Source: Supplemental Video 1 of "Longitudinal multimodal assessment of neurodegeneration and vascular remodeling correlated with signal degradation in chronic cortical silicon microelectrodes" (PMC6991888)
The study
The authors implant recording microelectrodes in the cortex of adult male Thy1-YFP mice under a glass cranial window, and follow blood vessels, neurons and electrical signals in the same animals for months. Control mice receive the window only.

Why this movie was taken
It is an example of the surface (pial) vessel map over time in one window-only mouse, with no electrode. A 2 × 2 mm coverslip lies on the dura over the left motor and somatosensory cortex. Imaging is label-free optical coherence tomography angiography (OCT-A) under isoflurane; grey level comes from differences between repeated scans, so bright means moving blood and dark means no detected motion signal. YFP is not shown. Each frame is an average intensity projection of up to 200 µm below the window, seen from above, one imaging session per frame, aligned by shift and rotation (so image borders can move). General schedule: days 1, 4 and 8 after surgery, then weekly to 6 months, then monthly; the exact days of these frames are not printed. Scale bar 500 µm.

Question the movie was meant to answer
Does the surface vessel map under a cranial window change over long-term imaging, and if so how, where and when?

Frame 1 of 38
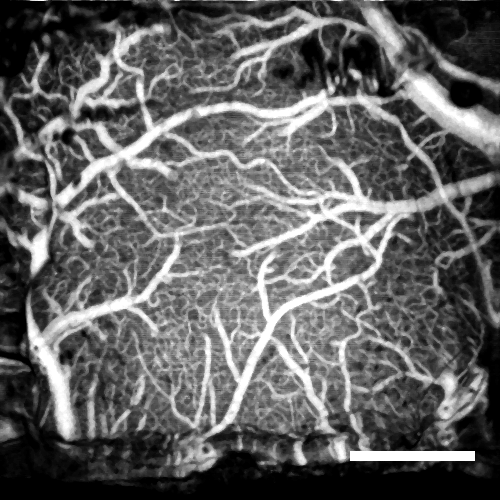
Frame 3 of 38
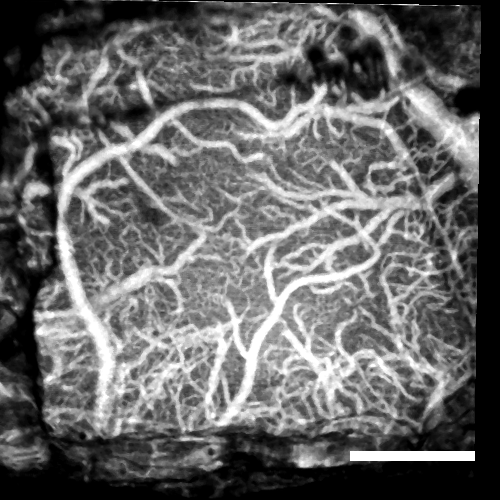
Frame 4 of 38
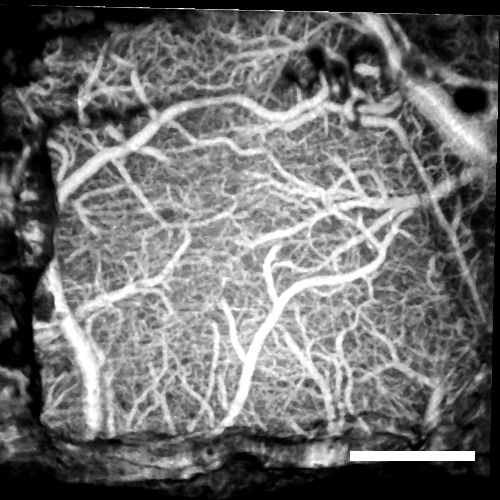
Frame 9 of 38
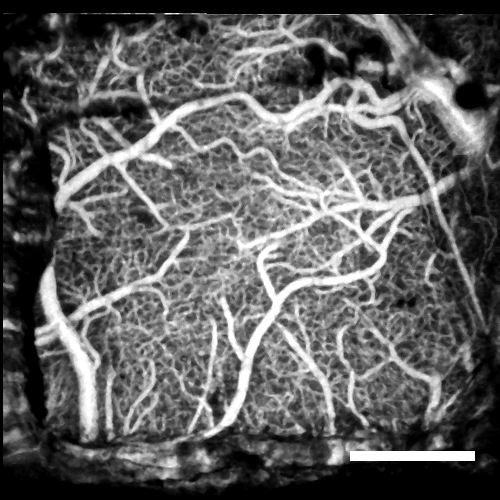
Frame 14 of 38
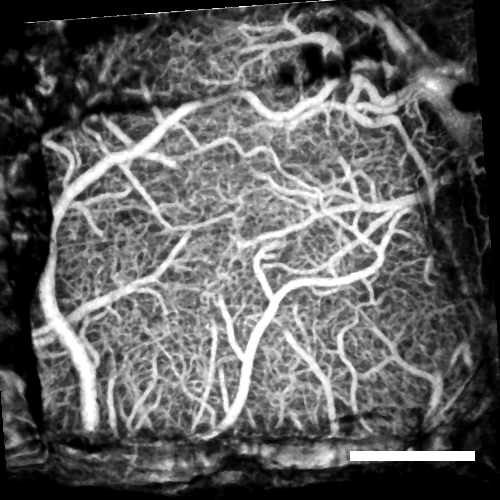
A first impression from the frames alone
A thin line beside a superficial vessel seems to mark, weeks ahead, where the first medial front will stop. Seen: the straight descending vessel crosses over the pial trunk from frame 1. By about frames 5-13 a narrow dark stripe runs beside it and interrupts the trunk's signal. The wedge that sharpens in frames 14-19 ends along nearly this line and barely moves until about frame 30. The later zone (frames 31-38) has a curved border instead. Inference: a pre-existing structure, such as a dural vessel with its fibrous sheath, a dural fold or the cut bone edge, may have guided or halted the first front for months, and the second advance began once the front crossed it. Alternative: the stripe is already the thin edge of the opaque layer, and the match only shows very early growth.

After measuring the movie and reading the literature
A day-one edge marks where darkening halts
In one mouse with a glass window over its brain, most of the line where a dark strip later stops is already visible as a faint step in the first images, probably because it is the rim of the window preparation, although this was not tested with depth images.

Two tests that the idea needs could not be run: depth images at the line, and a second animal's surface movie. What the line is made of, and whether it guides growth, are therefore untested.

What is seen, in one mouse: the wedge border of frames 18-24 follows a smooth curve. South of the central trunk, the strongest brightness step within the searched band already lies within 5 px (20 um) of that curve in 12 of 12 early frames, including the first session. A wider search agrees in 8 of 8 frames 4-11, but in frames 12-14 the strongest step is at the edge of that search, where darkening from the midline lies. North of the trunk the early step matches in only 1 of 12 frames. The dark stripe on the trunk is visible from frame 1, but its darkest point lies on the line in only 5 of 15 frames and slightly medial of it in the rest. So the stripe runs beside the future border, and it is older than the first reader reported.

Darkening then comes from the midline: the far band dims first, by about frames 9-13, and the band at the line falls to 0.16 of its neighbour in frame 16 and 0.09 in frame 19. Dimming inside the line begins at about frames 17-23. The claimed halt until frame 30 is therefore too long; there may be no real pause, although the line stays visible as the outer rim.

My inference is that the line is the rim of the preparation: glass, adhesive or bone edge (about 65%). It forms a polygon with the other window edges, and late in the movie border, left edge and bottom edge shift by about 12, 14 and 17 px. This evidence is limited. Frame-to-frame changes do not correlate significantly (rho 0.38, p 0.13), tissue next to the border moves partly with it in frames 25-30, and tissue registration near it fails later. A dural vessel or fold remains possible (about 20%). Presence in the first session argues against early regrowth as its origin.

The source paper already says that dura/bone regrowth starts at window edges and spreads (Video 1 caption and Fig S3). Edge-in closure is also known from rat windows (PMC6445076) and calvarial lesions (PMC11150404). What remains new is only the measured coincidence in one animal, which most likely shows where the window ends. SD002 adds only the later shadow in the same mouse; SD005 is deep and was judged by eye.

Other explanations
(a) Dural vessel with sheath or dural fold: about 20%. For: thin straight vessels lie inside the stripe, parallel to the border; local tissue partly moves with the border in frames 25-30; no early step north of the trunk. Against: larger late shift shared with left and bottom edges; polygon outline. Halting of growth by it: untested.
(b) Early thin regrowth: about 5%. Against: step at full position in frame 1, nominally 1 dpi.
(c) Shadow of the descending vessel: about 5%. Against: the line is 15-22 px lateral of the vessel and stays after the vessel is lost (frames 19-30).
(d) Registration or display artefact: about 5%. Against: present in both raw and locally registered kymographs.
Separate question: does the rim delay growth? Outside is dark by frames 16-19 while inside dims from frames 17-23, so any pause at the line is short or absent; not shown.

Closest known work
Nearest, opened: PMC6991888 (source): regrowth starts at window edges and spreads; same event, no line, no timing of this border. PMC6445076 (opened, passages): rat windows, fibrous healing organised at the craniotomy edge closes small craniotomies; same edge-in closure, no angiography of a day-1 line. PMC11150404 (opened, passages): calvarial lesions, new bone grows inward from the cut edge into vascularised tissue; same direction, different preparation, no pause. PMC9678361 and PMC7011942 seen in search results only. Left as new: only the measured coincidence, in one mouse, of a day-1 step with the later border. Not found in six searches.

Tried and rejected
Row-by-row border tracking was noisy after frame 24. Local registration fails after about frame 27 (NCC 0.53 or less), so late positions use raw frames. Left-edge threshold stuck at x=15 in frames 4-18; only 19-38 used, and frame 20 there is an outlier (17). The half-maximum tracker of the second front was erratic, and the zone ratios are noisy after frame 24. Top-edge tracker jumps after frame 28. SD005 inspected by eye only. The earlier statement that pial content moves opposite to the border was too strong and is withdrawn for tissue near the border.

